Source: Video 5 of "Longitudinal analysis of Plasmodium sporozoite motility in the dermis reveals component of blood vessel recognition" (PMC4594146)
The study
The authors inject Plasmodium berghei sporozoites into the ear skin of anaesthetised mice and film them by spinning-disk intravital microscopy, comparing control parasites with parasites carrying mutations in surface adhesion proteins.

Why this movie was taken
It shows one mutant, CSΔN, whose circumsporozoite protein lacks its N-terminal region, leaving the cell-adhesion domain constantly exposed. Similar movies were made of control sporozoites and of a second mutant. Sporozoites express mCherry (shown in green). Vascular endothelium is labelled by intravenous anti-CD31 coupled to Alexa Fluor 647 (shown in magenta); by the authors' test, lymphatic vessels are not stained at this time. Single panel labelled CSΔN. Filming starts 10 min after intradermal injection; the printed clock runs from 00:00 to 03:57 (min:s), 121 frames, so about 2 s apart. Each frame is a projection of 3-5 slices spanning 30-50 µm in depth. No scale bar; the methods give a field of about 500 x 500 µm.

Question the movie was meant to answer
How do CSΔN sporozoites move in the dermis, and how does their movement relate to the labelled blood vessels?

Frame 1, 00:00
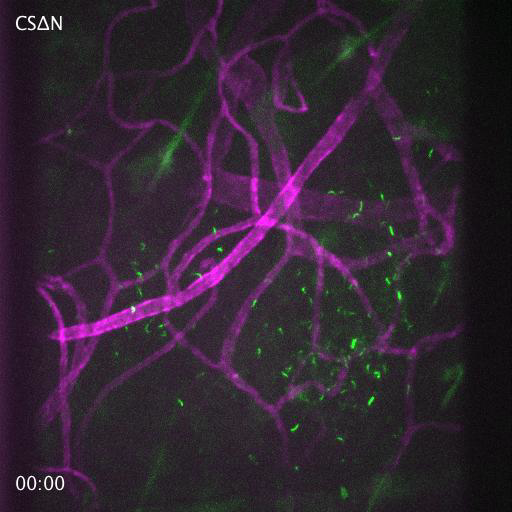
Plasmodium sporozoites, deposited by needle here rather than by a mosquito, must glide through the dermis, find a blood vessel and cross its endothelium to reach the liver. Gliding relies on an actin-myosin motor beneath the parasite membrane, which pulls surface adhesins such as TRAP rearward and drives the cell forward, typically at 1-2 µm/s in skin. The circumsporozoite protein (CSP) coats the cell. In other work, its N-terminus masks the adhesion domain during the journey, and proteolytic cleavage exposes that domain at the hepatocyte. CSΔN parasites expose it from the start, so the movie tests whether premature adhesiveness alters gliding or engagement with vessels.

Ten minutes after injection, dozens of mCherry-positive sporozoites lie scattered through the dermis as short rods and arcs, the curved shape expected of the cell. They are densest among the fine capillary branches on one side of a large vessel, probably nearer the deposit, and sparse elsewhere. Anti-CD31 outlines that trunk and its connected network; lymphatics are unstained. Several parasites overlap vessels, but a projection through 30-50 µm cannot separate contact from passing above or below. The larger diffuse streaks are probably autofluorescent hairs. One frame cannot show which parasites are moving.

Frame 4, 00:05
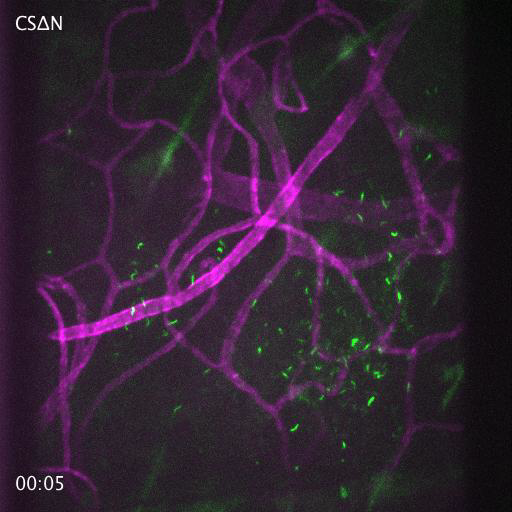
Some CSΔN sporozoites are gliding, so constant exposure of the adhesion domain has not abolished motility in the dermis. One leaves its overlap with the curved branch and closes on a stationary neighbour beside the trunk, covering roughly 15 µm in 5 s (2-3 µm/s, if the field is about 500 µm). Another in the same gap swings from an arc to a rod, and a pair above the dense cluster separates. The vessels hold still while parasites move in different directions, so tissue drift or flow cannot explain this; the actin-myosin motor probably drives it, with each cell's path bent by its own curvature and by the dermal matrix.

Many others, including bright rods in and below the cluster, barely shift. They may be pausing, held by adhesion, or damaged by injection; five seconds, without the control, cannot separate these. No vessel entry is visible, and the parasite leaving the branch may only have passed above or below it.

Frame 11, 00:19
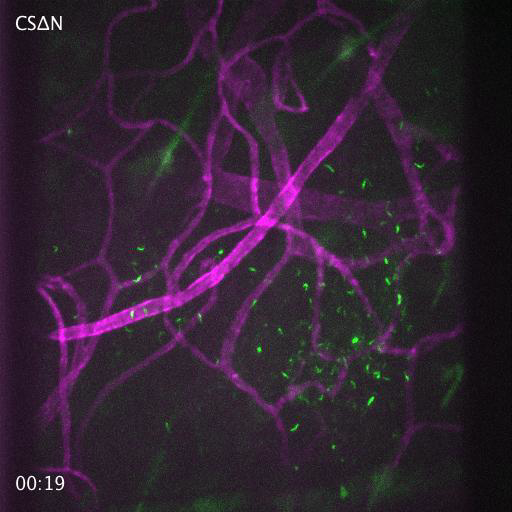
CSΔN sporozoites glide over tens of micrometres, switching between slow and fast phases. One beside the broad, faint vessel stays almost in place for about 4 s while straightening from its arc, then moves about 25 µm toward the large trunk in roughly 10 s, near 2.5 µm/s if the field is 500 µm. Probably its adhesive contacts first held it, then turned over fast enough for the motor to pull it forward.

One of the pair beside the trunk disappears there, and a parasite emerges on the opposite side by 00:15, still gliding slowly. If it is the same cell, it crossed over or under the vessel: blood flow would have swept away a parasite in the lumen. Overlap with CD31 therefore need not mean entry.

Several bright rods in and below the capillary-side cluster hold position, while neighbours turn or move short distances. Exposed CSP has not uniformly anchored these cells, though whether it lengthens pauses needs the control.

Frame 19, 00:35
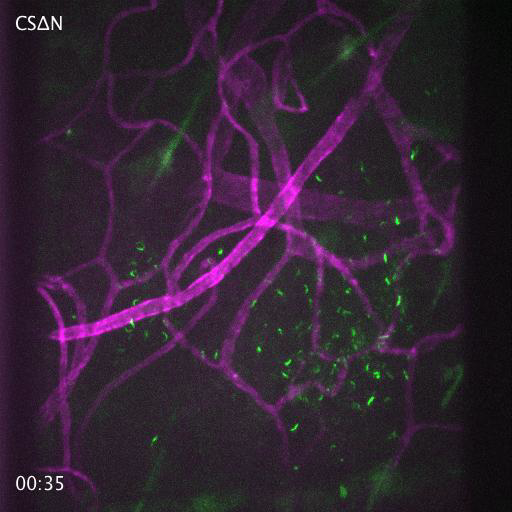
CSΔN sporozoites can reach vessels and leave them again, so exposing the adhesion domain does not make CD31-positive endothelium an obligate trap. The parasite that had been heading for the trunk slows at its edge around 00:25, pivots there for about 4 s, then glides back into the matrix at roughly 1-2 µm/s. The vessel sheath may have deflected it, or its natural curvature may have carried it round; a failed attempt to enter is also possible.

Another cell, followed throughout, overlaps the curved branch at 00:27-00:29 and emerges on its far side, covering about 35 µm in 16 s (near 2 µm/s). Keeping its course with only a brief slowdown fits passage over or under the vessel and strengthens the earlier warning about overlap.

In the matrix beyond the fine branch beside the lower trunk, one arc makes about a full turn without leaving its spot, so its motor is running although it gains no ground. Several bright rods around the cluster stay put, but a bright parasite there, steady until about 00:27, slides several micrometres out from a dimmer neighbour, so some holds are reversible. No entry into blood is evident.

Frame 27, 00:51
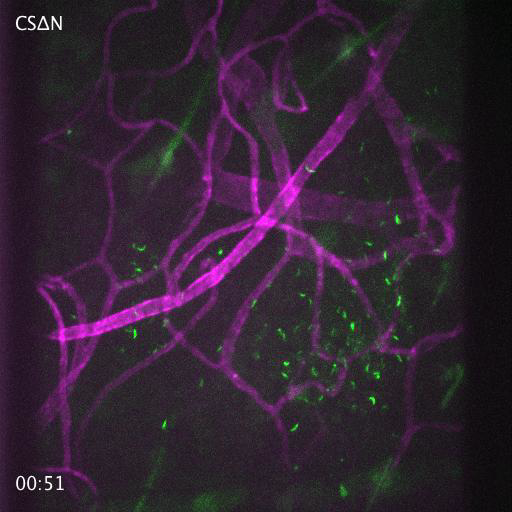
CSΔN sporozoites keep gliding while changing course sharply, so exposed adhesion domains still permit repeated release from the matrix. The isolated parasite in the open dermis below the network glides toward the vessels, swings sideways and dips back around 00:41-00:45, then advances again, its body rotating along the path. It averages only about 1 µm/s net despite continuous motion; cell curvature and fibre obstacles probably bend its route.

Another cell, overlapping a thin vessel at 00:35, moves off it into sparsely occupied dermis, covering nearly 30 µm in 16 s and fading as if moving deeper. A bright parasite that has lain over the lower trunk since the start slides off its margin and is clear of it by 00:43, still moving only about 0.6 µm/s. Both argue against obligatory capture by endothelium. Conversely, the parasite that turned away from the large trunk curves back and overlaps its edge by 00:51. Such a revisit could bring another chance at entry, but projection cannot establish contact.

Beside the side vessel that joins the upper trunk, a bright parasite leaves its place and glides about 20 µm along the vessel, dimming on the way as if tilting or changing depth. Several cluster rods remain fixed.

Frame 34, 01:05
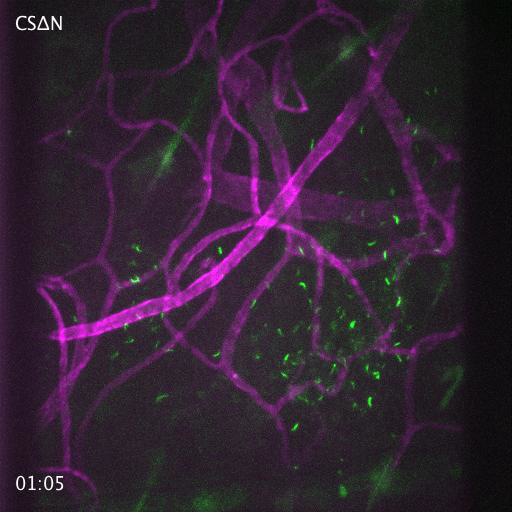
CSΔN sporozoites continue to move past endothelium without being held, even after close association with a vessel. The parasite overlapping the large trunk lingers there for several seconds, then emerges on the side opposite its earlier approach and glides into the matrix at roughly 2-3 µm/s. Its slow, intact exit fits passage over or under the vessel, so this revisit shows no evidence of entry; whether the pause involved CSP binding is unknown.

The isolated cell in open dermis moves about 25 µm toward the network in 14 s, near 2 µm/s and faster than its earlier net advance. It curves first one way and then the other as its arc turns, and it dims by 01:05. Probably the curved body is rolling as it glides around matrix fibres and tilting away from the imaged depth.

Meanwhile, a parasite comes into view around 00:55 at the edge of the small vessel junction below the trunk and glides onto it, covering about 12 µm in 10 s (near 1.2 µm/s). Several bright cluster rods still hold position, so active and arrested parasites coexist in the same tissue.

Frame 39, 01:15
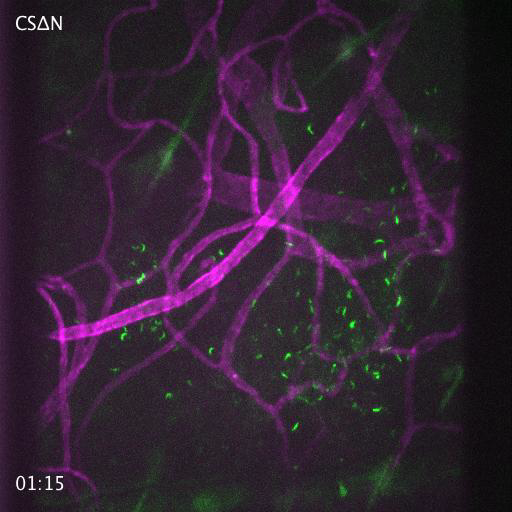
CSΔN sporozoites glide beside and across vessels more slowly than the fastest cells seen earlier. A parasite overlapping the branch just below the trunk crosses it at about 1 µm/s, turning from oblique to nearly transverse; it is still visible there at 01:15, so there is no sign of release into flow. Above the upper trunk, a parasite, probably the one that emerged earlier, glides about 15 µm farther away.

Other cells turn more than they travel. At the lower edge of the cluster, one rod slides about 10 µm and swings through nearly a right angle, then stops around 01:13. The isolated cell reappears as a compact arc, advances only about 7 µm, and stalls from about 01:11. The motor probably keeps driving curved bodies against adhesions or fibres that limit progress.

Several arcs brighten beneath the trunk while one above the cluster fades, mostly around 01:09-01:11; a small focal shift could contribute, so these are not clear arrivals or departures. Several cluster rods remain fixed.

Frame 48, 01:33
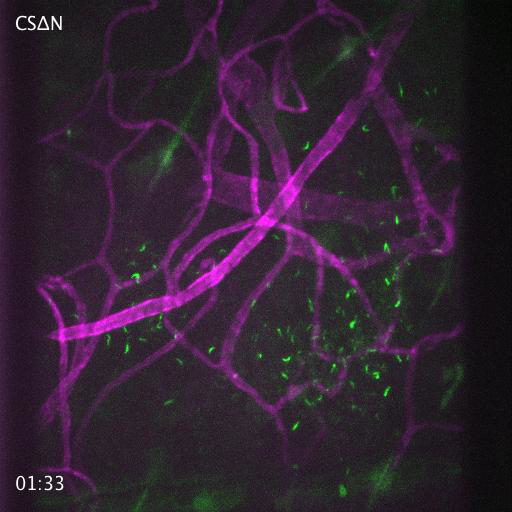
CSΔN sporozoites alternate between holding and gliding, so arrest can be reversible. The rod at the cluster's lower edge, which had stopped around 01:13, swings through roughly a right angle by 01:19, then creeps upward, covering about 20 µm in 18 s. Probably one set of adhesions let go and pivoting freed the cell. Inside the small vascular loop, a parasite that had held since the start bends into an arc by 01:19 and then dims, probably releasing and tilting out of the imaged depth. Another slides about 25 µm through the gap between two branches, near 2 µm/s.

At the upper trunk, the cell that had moved away holds until about 01:23, then glides back to the vessel's edge at roughly 1.5-2 µm/s. Such patrolling may offer repeated contacts with endothelium. The parasite crossing the branch below the trunk comes off it by 01:27, still intact, so it had passed over or under; it keeps gliding toward the trunk at about 0.8 µm/s and is still visible, though dimmer, at 01:33.

The isolated cell stays stalled, straightening from arc to rod with little displacement, probably by rolling or tilting. Several bright cluster rods remain fixed.

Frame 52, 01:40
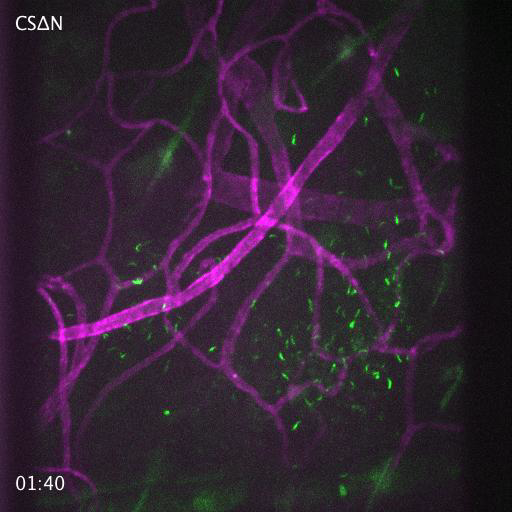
Curvature keeps steering some CSΔN cells round tight circles. On the fine branch beside the trunk, a bright arc turns about half a revolution almost on the spot, its open side swinging from one flank to the other between 01:33 and 01:40. This arc and the one in the matrix just beyond the branch have been turning in place since the start, so the circling is a sustained state and not a passing event. It resembles the circular gliding of sporozoites on glass. Adhesion or a small matrix pocket might confine them, although overlapping cells on the branch could mimic part of the turn.

Other cells travel. The parasite at the trunk's upper edge, the one that had returned, pivots and then glides away about 13 µm, so the revisit again yields no visible entry. Another, near the trunk's upper end, holds for about 2 s, then advances nearly 20 µm at roughly 3 µm/s.

The isolated cell breaks its stall but retreats about 10 µm, shrinking to a compact spot as if tilting end-on. A parasite below the lower trunk reaches its edge by 01:39 and stays visible there; contact remains unproven. Several cluster rods remain fixed.

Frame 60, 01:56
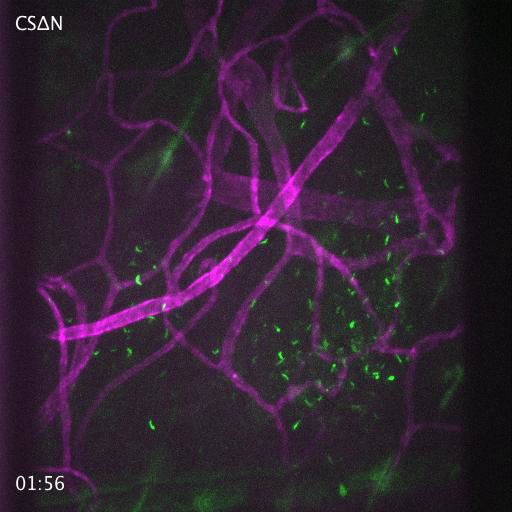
CSΔN sporozoites can follow a vessel's margin as well as turn away from it. Beneath the central trunk junction, the parasite that had crossed the branch below the trunk reaches the vessel wall, aligns with it by about 01:46 and creeps some 9 µm along it, near 0.6 µm/s and slower than most gliders seen so far. Its slowing from about 1.2 µm/s as it nears the trunk could reflect adhesion to the perivascular sheath, but fibres running beside the vessel could also guide it. Another glides about 20 µm alongside the upper trunk at a steadier 1.3 µm/s.

The bright arc on the fine branch keeps turning almost on the spot, from lying along the vessel to across it by 01:48. This supports tight circling around a small adhesion or in a confined pocket. A cluster rod likewise pivots about 90° with little travel, so a fixed position need not mean an inactive motor.

The isolated cell retreats farther from the network in two bursts near 2 µm/s, separated by a pause around 01:46-01:50. The parasite over the lower trunk stays put, giving no sign of release into flow.

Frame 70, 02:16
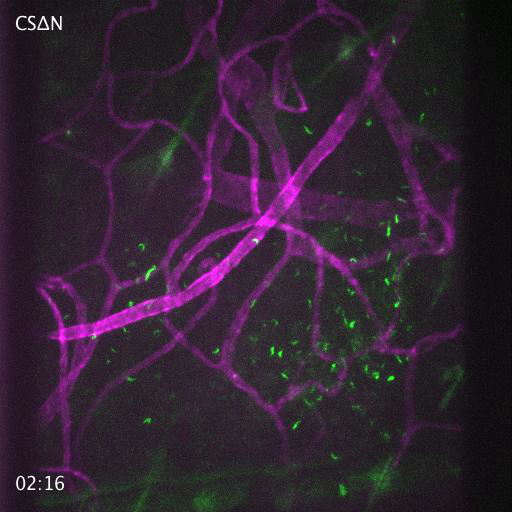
CSΔN sporozoites can stay associated with a large vessel without being carried off. The parasite that had followed the trunk wall near the central junction moves over the vessel by about 02:02, then folds into a tight arc and stays there to 02:16, reorienting with little travel. It may be adhering to or circling on the vessel's outer face. A cell free in the lumen should be swept away, though one attached inside, or invading slowly, is not excluded.

By contrast, the parasite that had held over the lower trunk crosses to its opposite edge by 02:06 and glides off along the root of a branch vessel, dimming but still visible at 02:16, so some 20 s over the trunk did not end in release into flow. Another parasite moves onto the lower trunk from its margin by 02:08 and creeps across it. Below that trunk, another glides about 25 µm in 20 s, reaching a thin vessel.

The tightly circling arc on the fine branch straightens after 02:06 and moves roughly 10-15 µm, so its confinement was reversible. The isolated cell stalls again, changing shape more than position until a final small turn. Several cluster rods remain fixed.

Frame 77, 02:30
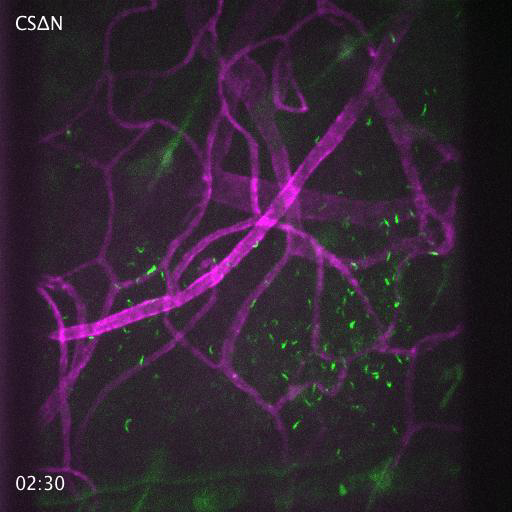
CSΔN sporozoites can associate with endothelium in different ways: one parasite slides along a vessel while others stay almost anchored. The cell that had reached the thin vessel below the trunk first follows it, swings steeply across by 02:22, then advances more slowly. It covers about 20 µm in 14 s (near 1.5 µm/s) while still overlapping CD31. Perivascular fibres or contacts with the vessel sheath may guide it, but overlap does not prove contact. The tight arc on the central trunk shifts only about 2 µm, so its hold now exceeds 25 s. The parasite creeping across the lower trunk reaches the opposite wall, and from about 02:24 lies lengthwise along it as a thin rod. Persistent adhesion or slow invasion remain possible for both.

Inside the cluster, two bright rods creep the same way by roughly 10 µm while vessels and nearby parasites hold still, so they are gliding and not drifting with tissue. Slow cells therefore need not be dead or permanently stuck.

The isolated cell leaves its stall and travels about 18 µm roughly sideways to its earlier approach, near 1.3 µm/s, then turns sharply as a clear arc by 02:30, still without reaching the network.

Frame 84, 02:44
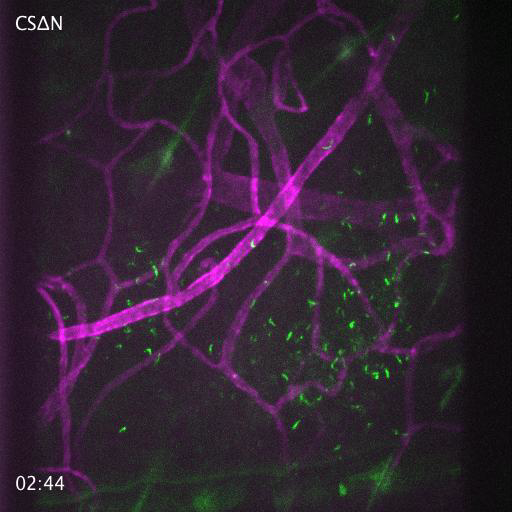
CSΔN sporozoites continue to move onto and off endothelium, while one stays engaged with the central trunk. The parasite on the thin vessel below the trunk slides off toward the trunk by 02:38, then curls into an arc and holds, still visible, so its stretch along the vessel did not lead to entry. Another, faint at first, brightens as if rising from deeper tissue and glides about 15 µm to overlap the same vessel by 02:44. At the upper trunk, one creeps from the edge onto the vessel, near 0.8 µm/s.

The tight arc on the central trunk has barely moved for about 40 s. Prolonged adhesion looks likelier than passage past the vessel, but slow invasion remains possible.

The isolated cell makes a U-turn: it retreats about 15 µm, compacts around 02:34-02:38 as if tilting end-on, then heads back toward the network. Curvature plus rolling probably reorients it. A cluster rod creeps roughly 10 µm; others stay fixed.

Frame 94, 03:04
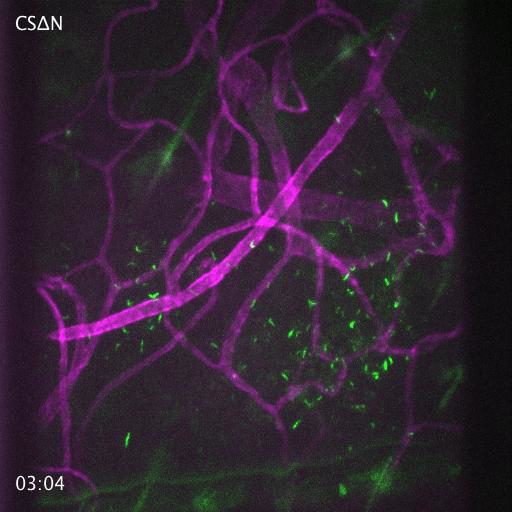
CSΔN sporozoites keep turning over their adhesions at vessels, and several are sliding along vessels or approaching them. The bright arc that had circled on the fine branch leaves it, gliding about 10 µm in the first 4 s and then slowing to roughly 1 µm/s, until it reaches the large trunk and turns parallel to its wall by 03:04. The perivascular sheath could be guiding or slowing it. At the upper trunk, the cell that had crept onto the vessel travels nearly 30 µm along its length at about 1.4 µm/s, far slower than free carriage by blood, so it is gliding on the wall or beside it.

The tight arc on the central trunk, held for about a minute, now makes roughly one full turn over the vessel without advancing. Its motor is therefore active while its position is fixed, as expected of a cell circling on a small adhesion or probing the wall; slow invasion remains possible. Another parasite leaves a capillary loop in the cluster, gliding straight at about 2 µm/s and dimming, probably with depth. The isolated cell reverses repeatedly within about 12 µm. Its renewed approach to the network did not last, probably because its curvature carried it round.

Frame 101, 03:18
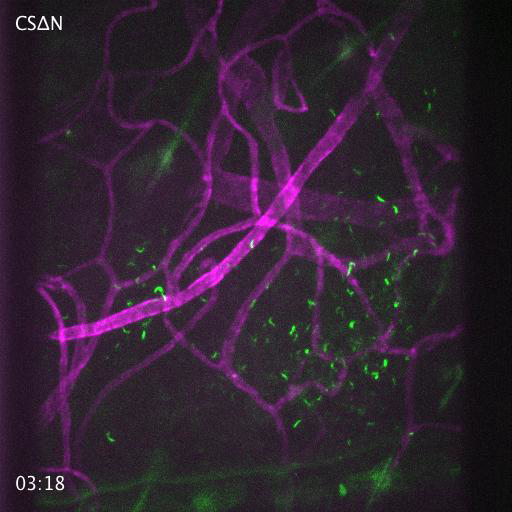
CSΔN sporozoites again leave the large trunk soon after reaching it, so exposed CSP does not lock every cell to endothelium. A parasite starting at the trunk's lower margin crosses it as a visible rod and reaches the opposite edge by 03:18, covering about 20 µm in 14 s (near 1.4 µm/s). That slow course fits gliding over or under the vessel, not free carriage in blood. The bright arc that had turned parallel to the wall slides only a few micrometres, then from about 03:14 curls into a tight hook off the vessel, so perivascular guidance was brief. At the upper trunk, the cell that had glided along it now lies just outside the wall, suggesting it remained extravascular.

The central trunk's parasite, in place for over 75 s, stops turning by about 03:06 and then keeps the same position and orientation. Its active circling has given way to arrest, perhaps because adhesion has become firmer or the motor has paused; slow invasion also remains possible. The isolated cell retreats, compacts around 03:08 as if tilting, then turns sharply and glides sideways about 15 µm near 2 µm/s. Several cluster cells reorient with little travel.

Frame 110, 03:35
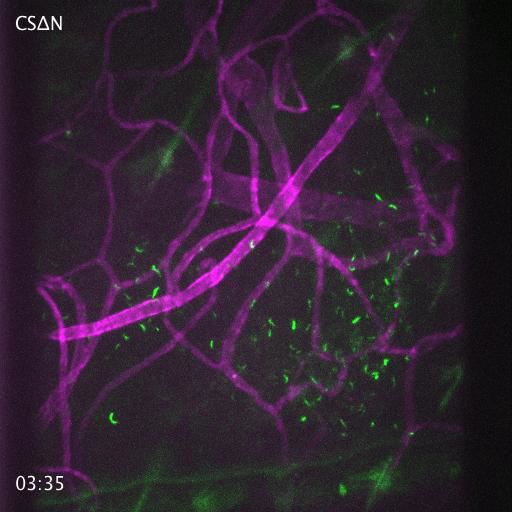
CSΔN sporozoites now show tight circling in very different places, so the loops do not require a vessel. Beside the large trunk, the bright hook makes about one full turn between 03:18 and 03:29 with little net travel. In open dermis, the isolated cell advances toward the network until about 03:29, then loops back, its arc making roughly a turn between 03:25 and 03:35. Each traces a small loop in about 10 s, near 2 µm/s, as on glass. Body curvature and steady motor drive probably suffice.

The parasite that crossed the trunk by 03:18 passes close beside the hook, then glides on past the side branch and reaches the fine branch by 03:35. Its continuous course through the matrix confirms that it had passed over or under the trunk without entering it.

The central trunk's parasite now holds still, neither turning nor advancing, after about 90 s at the site; adhesion or slow invasion remain possible. At the branch beyond the central junction, a bright rod that had overlapped the vessel moves off it to join an arc turning at the fork. The two are resolved as separate cells from about 03:25, so that overlap did not end in entry. Several cluster cells remain fixed.

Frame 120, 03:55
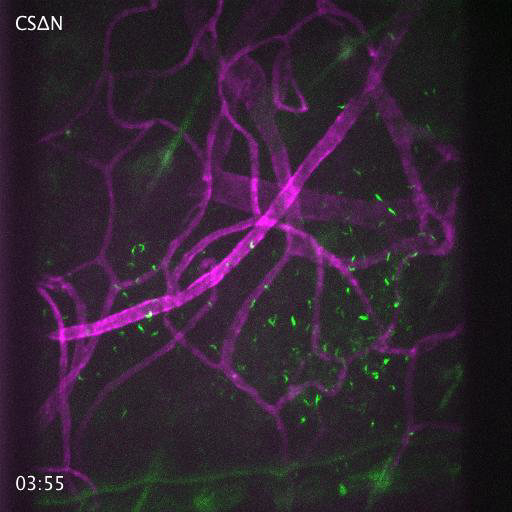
CSΔN sporozoites end the recording still gliding, with one more cell lingering over endothelium. The bright looping parasite beside the trunk breaks from its circle, straightens and crosses onto the vessel, moving about 20 µm by 03:49 (near 1.4 µm/s). From 03:51 it curls into an arc near the opposite margin and nearly stops. The central trunk's parasite, in place for over 110 s, remains motionless, and the thin rod along the lower trunk's wall is still there after about 90 s. These cells may be gripping the vessel's outer face or attempting entry; none is carried away by flow.

Circling also continues off the vessels. Beyond the fine branch, the long-resident arc is joined by the parasite that had crossed the trunk earlier and paused at the branch; by 03:55 the two lie face to face as a ring, gliding round the same small spot. Near the thin vessel below the trunk, another folds from rod to arc, loops within a few micrometres and dims.

The isolated cell straightens by 03:39, then shrinks and fades, probably leaving the imaged depth; it never visibly reached the network. Several cluster rods remain fixed. Exposed CSP thus permits gliding and prolonged vessel association, with no unambiguous entry seen.

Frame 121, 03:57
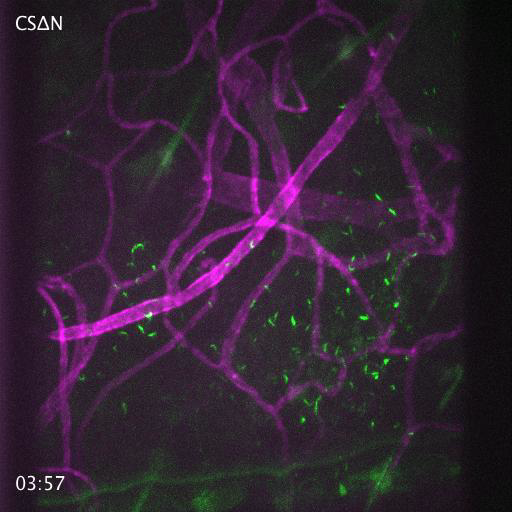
CSΔN sporozoites are still gliding in the last 2 s, while the cells lingering over the trunk hold their places. Beyond the fine branch, the face-to-face ring has opened: one side is empty, and the two arcs now lie almost end to end along a shared curve. The resident has probably glided round faster than the newcomer, as two cells following the same small circle would. Beneath the trunk, a neighbour straightens from a short arc to a rod with little travel, and in the cluster a compact group spreads slightly while most rods stay fixed.

The central trunk's parasite has now been at its site for nearly two minutes, the thin rod along the lower trunk's wall for about a minute and a half, and the most recent arrival remains curled at the margin. Firm adhesion to the vessel's outer face or slow invasion both remain possible; no entry is demonstrated. This movie alone cannot show whether exposed CSP makes such holding more frequent.

